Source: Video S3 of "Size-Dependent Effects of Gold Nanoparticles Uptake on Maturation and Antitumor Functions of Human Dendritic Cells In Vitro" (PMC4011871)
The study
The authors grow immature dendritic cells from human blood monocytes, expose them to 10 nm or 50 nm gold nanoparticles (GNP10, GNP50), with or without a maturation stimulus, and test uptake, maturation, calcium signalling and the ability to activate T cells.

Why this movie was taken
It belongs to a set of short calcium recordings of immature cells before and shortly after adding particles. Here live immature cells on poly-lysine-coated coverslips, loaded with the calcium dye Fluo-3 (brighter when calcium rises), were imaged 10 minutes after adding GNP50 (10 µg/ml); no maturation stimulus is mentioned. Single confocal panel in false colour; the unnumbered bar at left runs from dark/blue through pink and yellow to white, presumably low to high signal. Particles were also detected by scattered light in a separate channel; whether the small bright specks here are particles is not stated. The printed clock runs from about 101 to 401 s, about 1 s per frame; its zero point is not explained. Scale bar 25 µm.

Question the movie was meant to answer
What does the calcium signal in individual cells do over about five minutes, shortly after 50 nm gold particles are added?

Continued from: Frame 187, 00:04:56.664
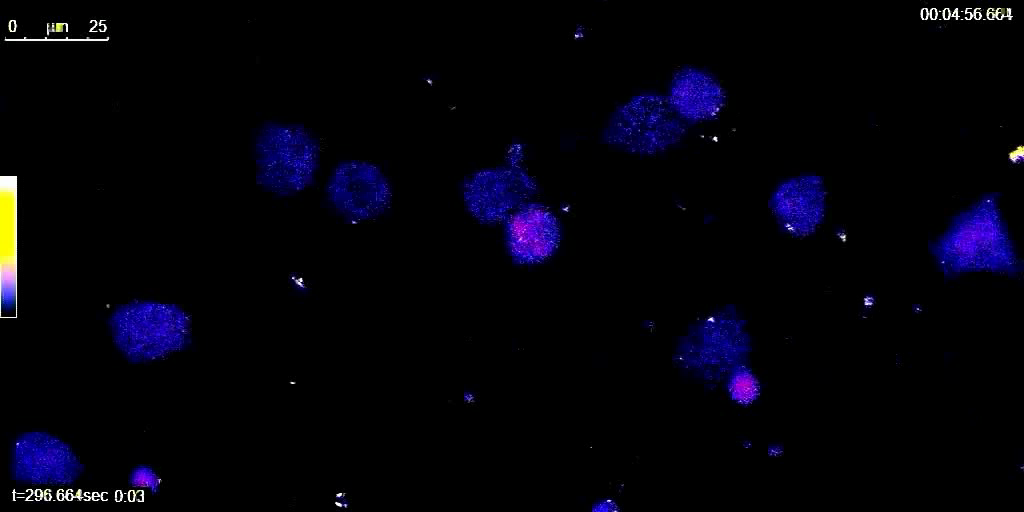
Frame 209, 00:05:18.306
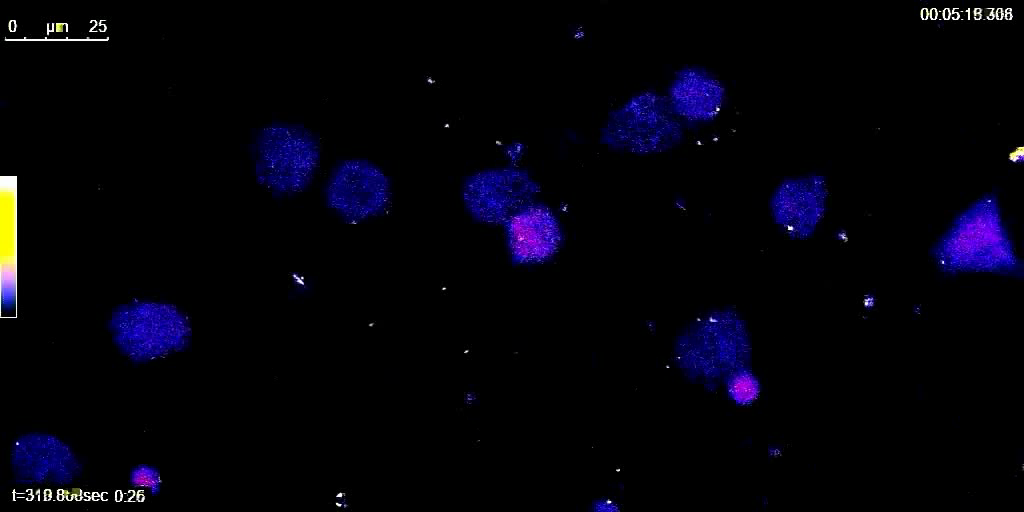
The corner dendritic cell fires its second full calcium signal and clears most of it. Fluo-3 rises steeply over the cell centre between 297 and 300 s, stays high to about 305 s, passes half its height near 314 s and at 318 s is still somewhat above rest, with its outline unchanged. The slow brightening before 297 s probably was local release building toward a cell-wide event.

The corner cell's peaks lie about 150 s apart, the central round cell's onsets about 85 s, so no common rhythm is evident. The triangular cell crests at about 302 s and again near 318 s, and the round cell of the other touching pair crests near 302 s before sagging. Three separate cells peaking around 300 s could share an input, but their rises took from a few seconds to half a minute, so coincidence is at least as likely. The corner cell's speck is present at rest and during the signal, so if it is a particle, contact alone does not set the timing.

The central round cell holds its second plateau beyond 40 s, while its partner stays dim. This contrasts with the corner cell's short transients, probably reflecting a different balance of release, entry and pumping.

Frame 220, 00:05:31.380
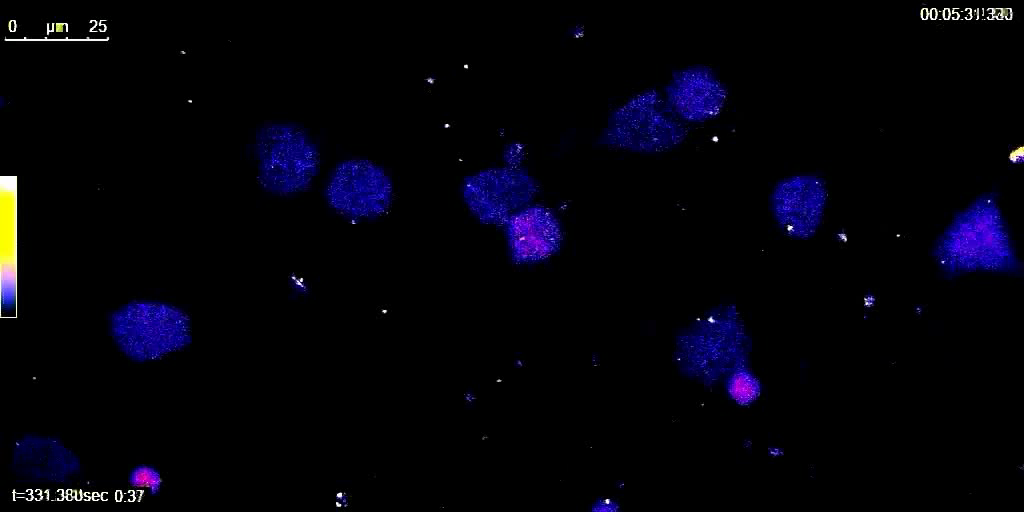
The corner dendritic cell finishes clearing its second calcium signal. Its Fluo-3 signal keeps sinking from 318 s until about 326 s and then stays very dim, with its outline unchanged. Counted from the steep rise, this transient lasts nearly 30 s, much like the first, and both spend about 16-18 s above half height. That repeat suggests the cell's own release and pumping set the duration. The speck at its edge stays through the decline, so if it is a particle, it does not keep calcium raised.

The central round cell remains raised a minute after its second onset, but has begun to come down slowly since about 316 s, so pumping is probably starting to gain. Its partner brightens by at most a tenth. The third responder meanwhile creeps upward from its low resting level, the same slow drift that preceded its first spike.

The triangular cell sinks from its crest at 318 s, and the small bodies near the corner and spread cells stay raised, the first brightening to about 330 s. The isolated oval cell only flickers as specks drift past, and no new dendritic cell fires.

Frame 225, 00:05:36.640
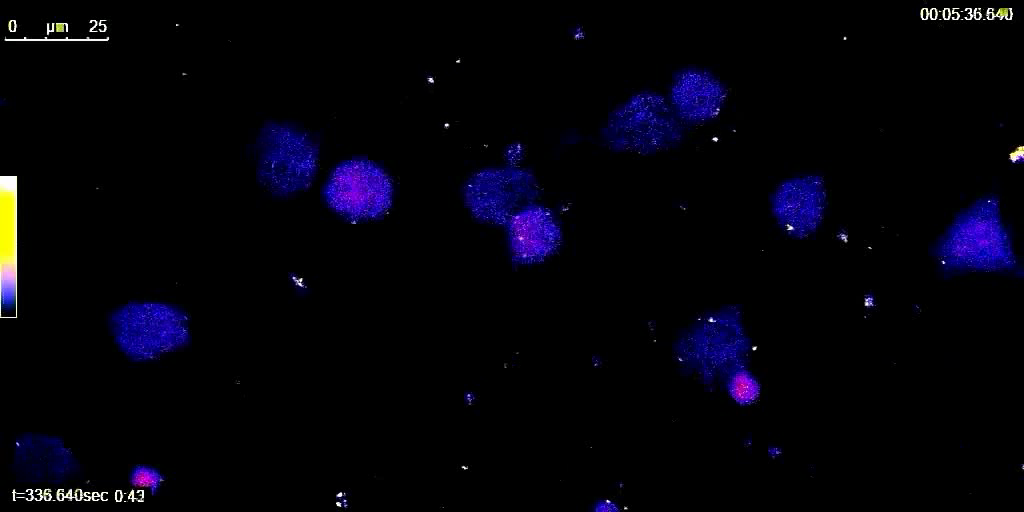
The third responder, the round dendritic cell beside the oval one, begins a second calcium signal. After drifting up slowly for 20 s or more, its Fluo-3 signal steepens at 332-333 s and climbs through 337 s, strongest over the centre as before, with little change in outline. The slow drift followed by a steep rise repeats the form of its first event. It fits an ER that refills while cytosolic calcium edges up, until channels recruit one another, though entry could contribute.

All three dendritic cells that fired strong signals have now repeated, each after recovering. This cell's onsets lie roughly 100 s apart, against about 85 s and 150 s for the others, which strengthens the case for cell-autonomous release and refilling over one shared trigger. The speck at its edge was present through rest and both onsets, so if it is a particle cluster, it does not set the timing, though it could still raise excitability.

The oval neighbour stays quiet. The central round cell is still raised past a minute but continues its slow decline, and the triangular cell is at another low point near 336 s.

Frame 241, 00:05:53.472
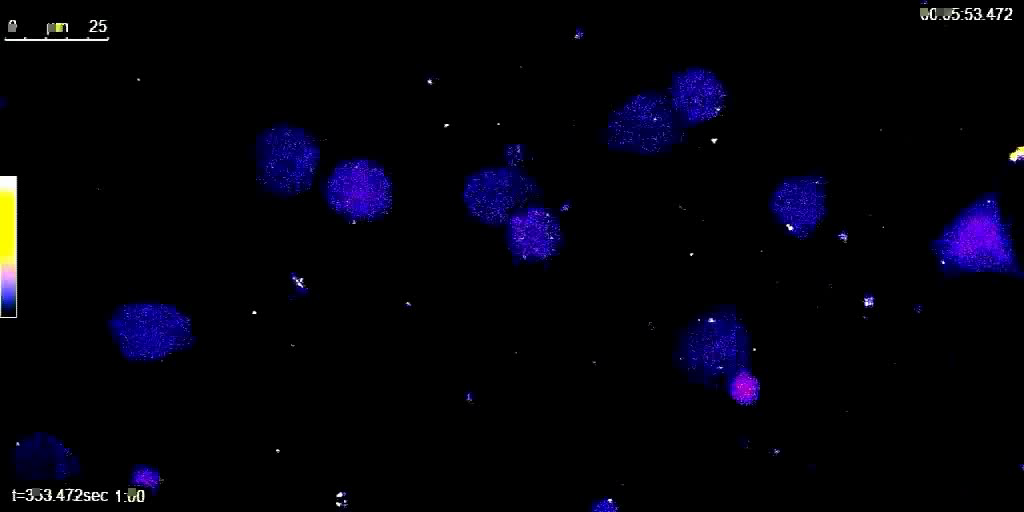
The third responder peaks and starts to clear its second calcium signal. Its Fluo-3 signal is highest near 342 s, falls through 347-351 s and at 353 s is still about halfway up, so its time course so far resembles its first transient, as expected if the same release and pumping machinery sets it.

The triangular spread cell at the field's edge raises its calcium again, another of its slow swells. Its centre climbs from the low point near 336 s to a maximum around 347 s, about 45 s after its crest at 302 s, and is still raised at 353 s, with its outline little changed. The rise takes about 10 s and is modest, perhaps because release channels are recruited gradually or only part of the store empties each time. Repeated waves of similar height show that this cell can clear as well as raise calcium.

The central round cell continues the slow decline under way since about 316 s and by 350-353 s has lost most of its rise, some 80 s after onset. Pumping is probably overtaking a fading release or entry. The small body near the corner cell also fades, while its counterpart against the spread cell stays raised.

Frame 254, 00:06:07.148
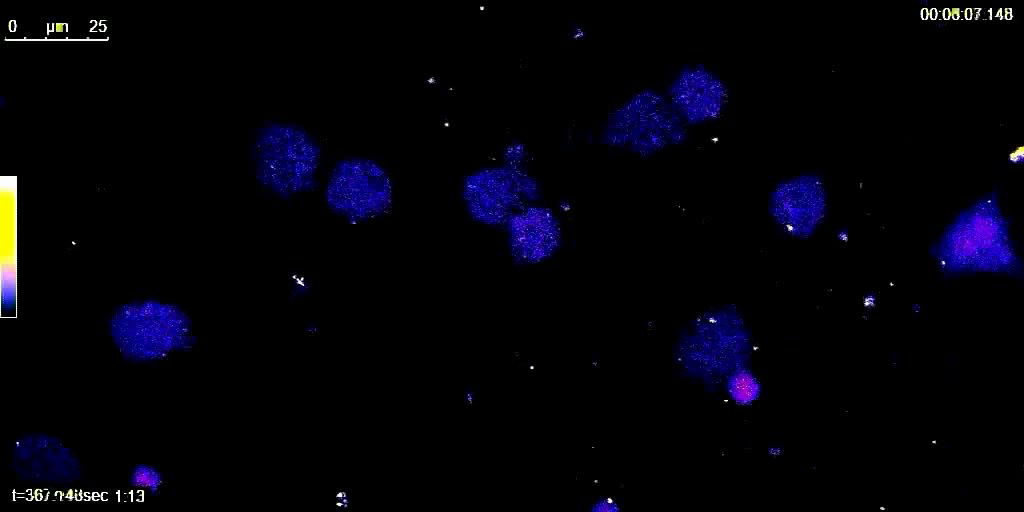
The third responder, the round cell beside the oval one, clears most of its second calcium signal, but not smoothly. Its Fluo-3 signal pauses at a shoulder about halfway down around 353-360 s, then sinks through 362-367 s and is still somewhat above rest at 367 s, with its outline unchanged. A little extra release or entry late in the signal could make such a shoulder. The event is thus running slightly longer than its first, although both stay above half height for about 17 s.

The triangular cell also ebbs: its centre stays high until about 355 s, then dims to near 361 s and begins to edge up again by 367 s. Its recovery is never complete before the next rise, as expected if it cycles gently rather than spiking.

The central round cell has nearly cleared its long second signal. It declines steadily to about 361 s and then levels off a little above its earlier rest, over 90 s after onset and longer than its first. Release or entry has probably faded slowly rather than stopping at once. Its partner stays dim, and no new cell fires.

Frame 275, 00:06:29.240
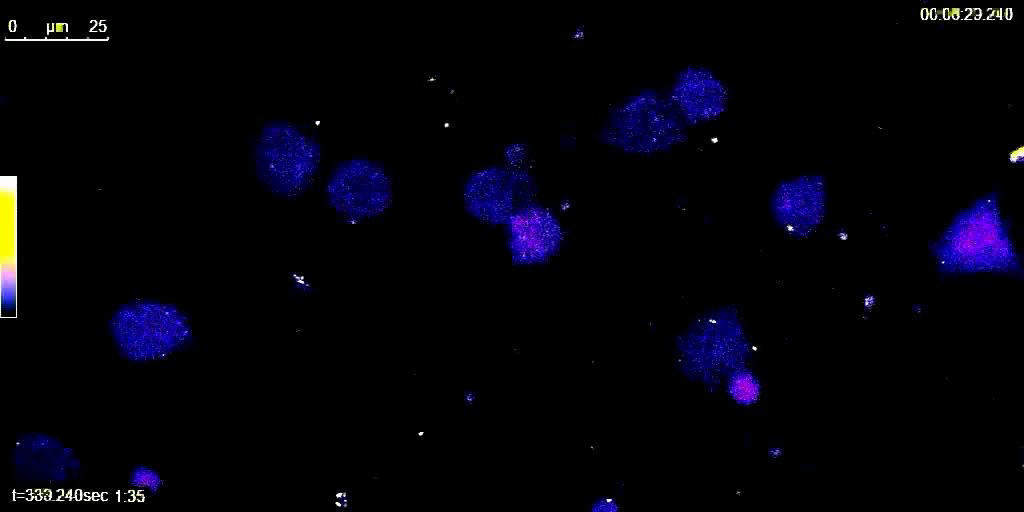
The round dendritic cell of the central pair raises its calcium again before fully returning to rest. Its Fluo-3 signal is flat and only a little above rest from about 362 to 378 s, climbs from about 380 s and is high by 386-389 s, strongest toward its partner as before. Pumping had nearly won, then release or entry regained the upper hand. The steep rise comes about 110 s after the second onset and more slowly than the first two, but the pause at a low level suggests a third event rather than a continuation. Its ER has probably kept or regained enough calcium to release. The partner stays dim.

The triangular cell cycles on: its centre crests near 373 s, dips by 380-382 s and crests again at about 389 s. These peaks follow one another faster than its earlier swells, perhaps because each is smaller and refilling is quicker, or because its drive has increased. Repeated partial recovery fits fluctuating release or entry better than a lasting leak.

The third responder reaches rest near 377 s and the corner cell stays dim, so the renewed rises are not a field-wide response. The small body against the spread cell stays raised.

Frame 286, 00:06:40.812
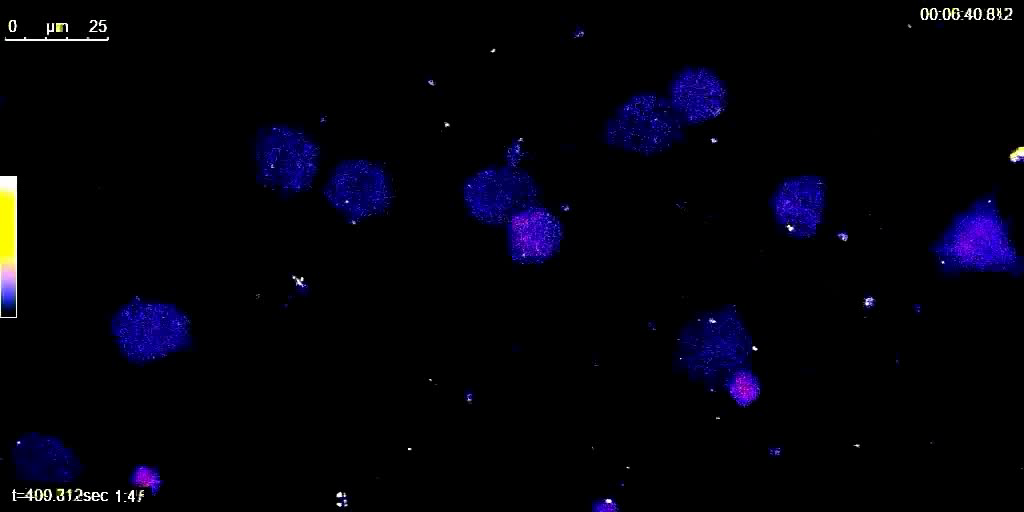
The central round dendritic cell holds its renewed calcium signal to the last frame. Its Fluo-3 signal, still strongest toward its partner, stays level from about 390 to 401 s, so release or entry is roughly matching pumping, and the partner stays dim. The triangular cell loses its last crest, its centre dimming by about a tenth between 390 and 396 s, as after its earlier swells. The small body near the corner cell jumps again at 397-398 s without a spike in that cell, one more sign that calcium signals stay within individual cells. The corner cell and the third responder have edged up slightly from their lowest levels, like the slow drift before their earlier spikes, but neither fires.

Over five minutes, three of about eleven large cells fired strong, repeated signals, the triangular cell cycled gently throughout, and the rest stayed quiet or changed only mildly. That pattern fits intermittent store release and refilling, probably with varying entry, better than a shared response to GNP50. The same study's recording of untreated immature cells shows unsynchronised, repeated transients too, so such activity does not require particles; whether particles changed its rate cannot be read from this one field.

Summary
Immature dendritic cells keep cytosolic calcium low by pumping it out of the cell and into the ER, and signal by briefly letting it back in. In this recording most cells stayed near rest, but three of about eleven large cells fired strong signals, each on its own schedule. The corner cell fired twice (139-170 s and about 297-326 s), as did the round cell beside the oval one (about 232-267 s and 332-377 s), each event peaking within about 10 s and staying above half height for 16-18 s. A slow upward drift preceded several of these spikes, then turned into a steep rise. The central round cell instead gave long signals: 187-248 s with two humps, 271 to about 361 s, and a renewed rise from about 380 s to the end. The triangular cell cycled gently throughout, cresting near 117, 171, 250, 302, 318, 347, 373 and 389 s, and the round cell of the other touching pair swelled once, slowly, to about 302 s. Outlines barely changed and contacting neighbours did not follow. ER release and refilling, with varying calcium entry, probably explain this, but the movie does not identify the source.

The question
About five minutes of Fluo-3 signal show mostly quiet cells, with a minority producing repeated, unsynchronised rises: short transients in two cells, long signals in one, and shallow recurrent swells in another. The central round cell is near rest at 101 and 266 s but raised at 195, 331 and 401 s, while its partner stays dim. For describing individual cells, the movie answers clearly; one frame near 202 s replays the opening image and must be ignored, and several quiet cells dim by about a fifth over the recording, probably from dye bleaching or loss. For an effect of GNP50 it answers only partly. In the same study's untreated recording about seven of twelve cells show transients, some repeatedly, and about five of thirteen or more do so with 10 nm particles. Spontaneous activity is thus enough to explain what is seen here, and no large shared rise occurs. Different cells, display scales and single fields mean a change in rate can be neither shown nor excluded, and the first 10 minutes are unseen.

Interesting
1. Duration appears cell-specific: two cells each repeated short transients, while the central round cell repeated signals of a minute or more. Cells may differ in IP3 production, entry or pumping. Moderately sure, from few events. Test: longer recordings, removing external calcium, or blocking store-operated entry, IP3 receptors or SERCA.

2. The small bodies change calcium independently of adjacent large cells. The one against the spread cell stays raised almost throughout; the one near the corner cell rises and falls repeatedly. They could be lymphocytes, dying cells or fragments. The independence is fairly clear, their identity unknown. Test: CD3, CD11c, annexin V and viability staining after imaging.

3. Specks, if particles, sit on cells through both rest and signalling, so contact alone does not set spike timing. Moderately sure for visible specks; unresolved or internalised particles could still act. Test: record scattered light and calcium together from before addition, comparing spike times with particle arrivals and untreated controls.

